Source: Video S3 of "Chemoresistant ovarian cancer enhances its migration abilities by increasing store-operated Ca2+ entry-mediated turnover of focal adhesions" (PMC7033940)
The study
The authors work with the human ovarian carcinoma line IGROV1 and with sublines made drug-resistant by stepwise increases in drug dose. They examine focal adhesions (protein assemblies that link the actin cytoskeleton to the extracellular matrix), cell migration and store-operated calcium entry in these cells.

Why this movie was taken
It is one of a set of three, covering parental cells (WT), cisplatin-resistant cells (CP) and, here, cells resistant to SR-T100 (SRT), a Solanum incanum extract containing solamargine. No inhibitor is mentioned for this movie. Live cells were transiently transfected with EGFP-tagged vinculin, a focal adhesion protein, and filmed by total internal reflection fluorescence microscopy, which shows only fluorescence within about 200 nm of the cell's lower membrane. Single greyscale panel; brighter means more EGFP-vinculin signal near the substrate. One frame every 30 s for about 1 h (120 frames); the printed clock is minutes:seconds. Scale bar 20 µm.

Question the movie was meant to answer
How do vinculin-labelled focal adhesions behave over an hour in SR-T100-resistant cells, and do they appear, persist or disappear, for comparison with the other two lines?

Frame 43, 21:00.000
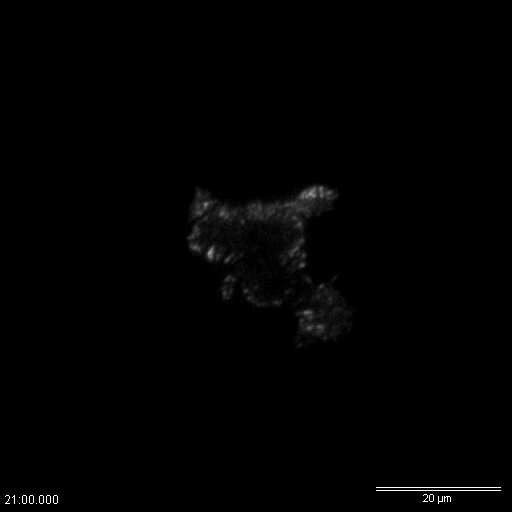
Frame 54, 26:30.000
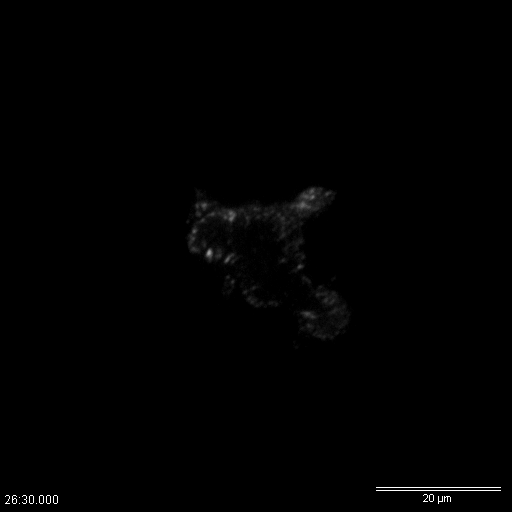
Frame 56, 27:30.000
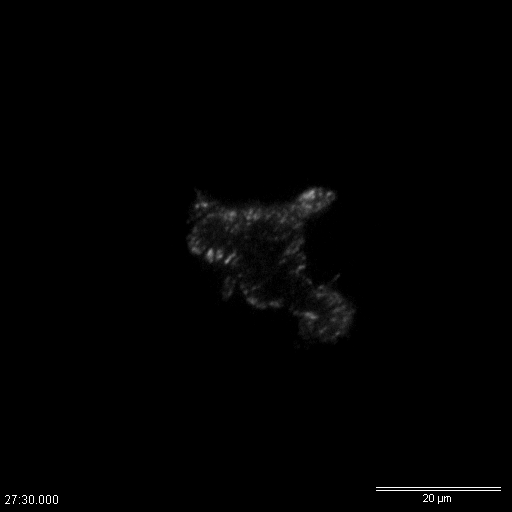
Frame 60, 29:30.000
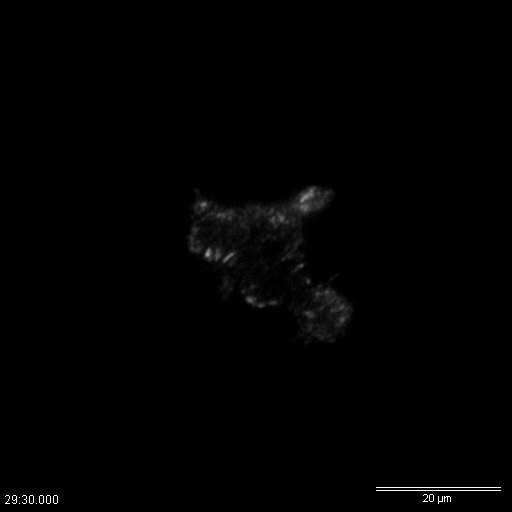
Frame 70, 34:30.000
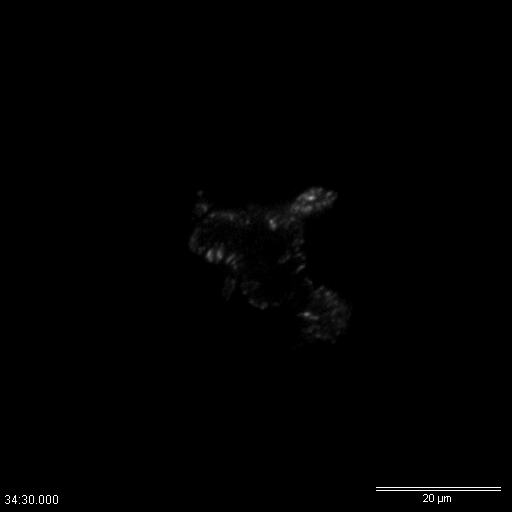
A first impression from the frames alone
An inward streak is rebuilt at nearly the same spot and slant after being lost. Seen: a long inward streak stands at 23:00-23:30 and breaks into specks by 26:30; an inward streak of the same slant is present at about 30:30-32:00 and weakly to 35:30; it is not distinct during the 40s; a sharp bar then forms at 54:30-59:30. By eye the inner end lies within about 1 µm of the same place each time. The notes treat these as separate events. Inference: something may outlast the vinculin, such as clustered integrin, a matrix patch or an actin bundle fixed beside the probable nuclear region, so that rebuilding starts there. A geometry that always pulls along the same line is the simpler alternative.

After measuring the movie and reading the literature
A dimmed adhesion track brightens again in place
In one drug-resistant ovarian cancer cell, one bar-shaped grip on the surface (one of 35 bar sites measured) brightened three times along nearly the same line in an hour, and in the long pause it dimmed about 80% but left a faint trace, so it was not shown to be fully lost and rebuilt.

Adhesions normally form near a cell's rim, lengthen along the direction of pull and are taken apart. The first reader thought one inward adhesion in this SR-T100-resistant cell was lost and rebuilt on the same spot, perhaps because something unseen marks it. That cause cannot be tested here: only vinculin is labelled.

The repeat is real, at one site in one cell. On the right margin a vinculin streak is bright at about 22:30-24:30, 30:30-33:30 and 54:30-59:30. After drift correction each lies within 0.35 µm of one line, with slant 31-45°. The first is longer and steeper, so the match is best between the second and third. Such returns are uncommon: of 35 bar sites in this cell, 24 dim strongly and 2 return, this one included.

Complete loss is not shown. Between the first two episodes contrast only about halves. In the long gap, 37:30-46:00, it falls about 80%, but a faint line stays within 0.12 µm of the bright one. It exceeds 0 of 1000 false placements in featureless interior being as high, and is absent at the mirrored angle. Against the structured lobe it is not exceptional: 21-23 of 266 placements are as high. Focus alone is unlikely, because the ratio to a neighbouring adhesion falls from 0.66 to 0.10 and then rises, although part of that rise is the neighbour dimming.

In the third episode brightening starts on the rim side and reaches the inner end last, so it does not look seeded from the inner end.

The best reading, at about even odds, is one track whose vinculin content falls and refills. The residue does not predict return: 3 of 24 dimmed sites here and 6 of 28 in the parental cell keep a similar ridge, and no parental site of 47 returns. The close rival is that fresh rim adhesions are drawn along the same line of pull; the neighbour shares the slant for most of the movie.

No clear equivalent was found in four other movies. Counts of 0 of 47 (parental) and 4 of 77 (cisplatin-resistant, not checked individually) come from one cell each, with different thresholds, so no link to resistance is made.

The paper plots only mean rates. The nearest known result is a stable integrin scaffold on which adhesion proteins come and go (PMC10920918). What is left as new is one descriptive example. Imaging integrin and actin through the gap would decide.

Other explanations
1) Constant pulling geometry: fresh adhesions form at the rim and are drawn inward along the same line (about 38%). For: the neighbour lies at 32-43° until f109, near the streak's 31-45°; the third episode moves inward from rim puncta. Against: a faint ridge bridges the gap on the line; the upper lobe lies at 53-66° and the neighbour at 55° at the end, so the slant is not universal; return is rare, 2 of 35 sites.

2) A vinculin-free scaffold (integrin cluster, matrix patch) re-seeds the inner end (about 8%). For: place repeats. Against: vinculin was not shown to be absent, and in the third episode the inner end brightens last. Untestable with one label.

3) One adhesion at different focus or height (about 4%). For: whole-frame brightness flickers, f79 very dim. Against: neighbour ratio falls from 0.66 to 0.10. Local membrane lift is not excluded.

4) Noise, drift or repeated frames: rejected for the three bright episodes.

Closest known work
Nearest: PMC10920918 (opened by passages). Live imaging shows focal adhesions and non-canonical adhesions interconverting on a stable, long-lived alphaVbeta5 integrin scaffold by losing and regaining accessory proteins. Same: accessory proteins leave and return at a fixed place. Differs: it images integrin and stonin1; here only vinculin is seen, a residue remains, and refilling is rim-first. What is left as new is one descriptive example in an SR-T100-resistant cell.

PMC10325090 (opened by passages): model with an actin fibre as template for adhesion elongation; notes cycles of nascent adhesion disassembly and reassembly. Same: fixed line and slant. Differs: simulation, no re-brightening after minutes.

PMC4714978 (opened by passages): stress fibres form by centripetal arc fusion and align adhesions. Same: geometry rival. Differs: no site reuse in passages read.

PMC10435235 (not opened, abstract start): phospho-Cas and inactive integrin beta1 clusters precede vinculin. Differs: first assembly.

PMC6639384 (not opened, abstract start): about 40% of paxillin and vinculin stably bound for over half an hour; compatible with a residue.

PMC3275371 (stress-fibre template): not available, known only by title.

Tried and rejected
Gap ridge against structured nulls: not special (streak below the 11-site null maximum in the gap; z 1.4-2.4; 21-23 of 266 as high). Against featureless interior: clear. The claim therefore depends on the null.
Residue as a predictor of return: came out against.
Link to drug resistance: not supported; CP returns 4 of 77, SRT 2 of 35, WT 0 of 47, one cell each, thresholds set differently for WT and CP than for SRT.
Threshold segmentation failed in the gap (jumped to rim puncta). A second drift landmark wandered and was dropped. f94-109 contrast (11-16) is contaminated by rim puncta, so only f76-93 is used as the clean gap. My earlier draft gave a 10-15 min dim period; the clean gap is 8.5 min.
Searches for adhesion site reuse found no direct match.

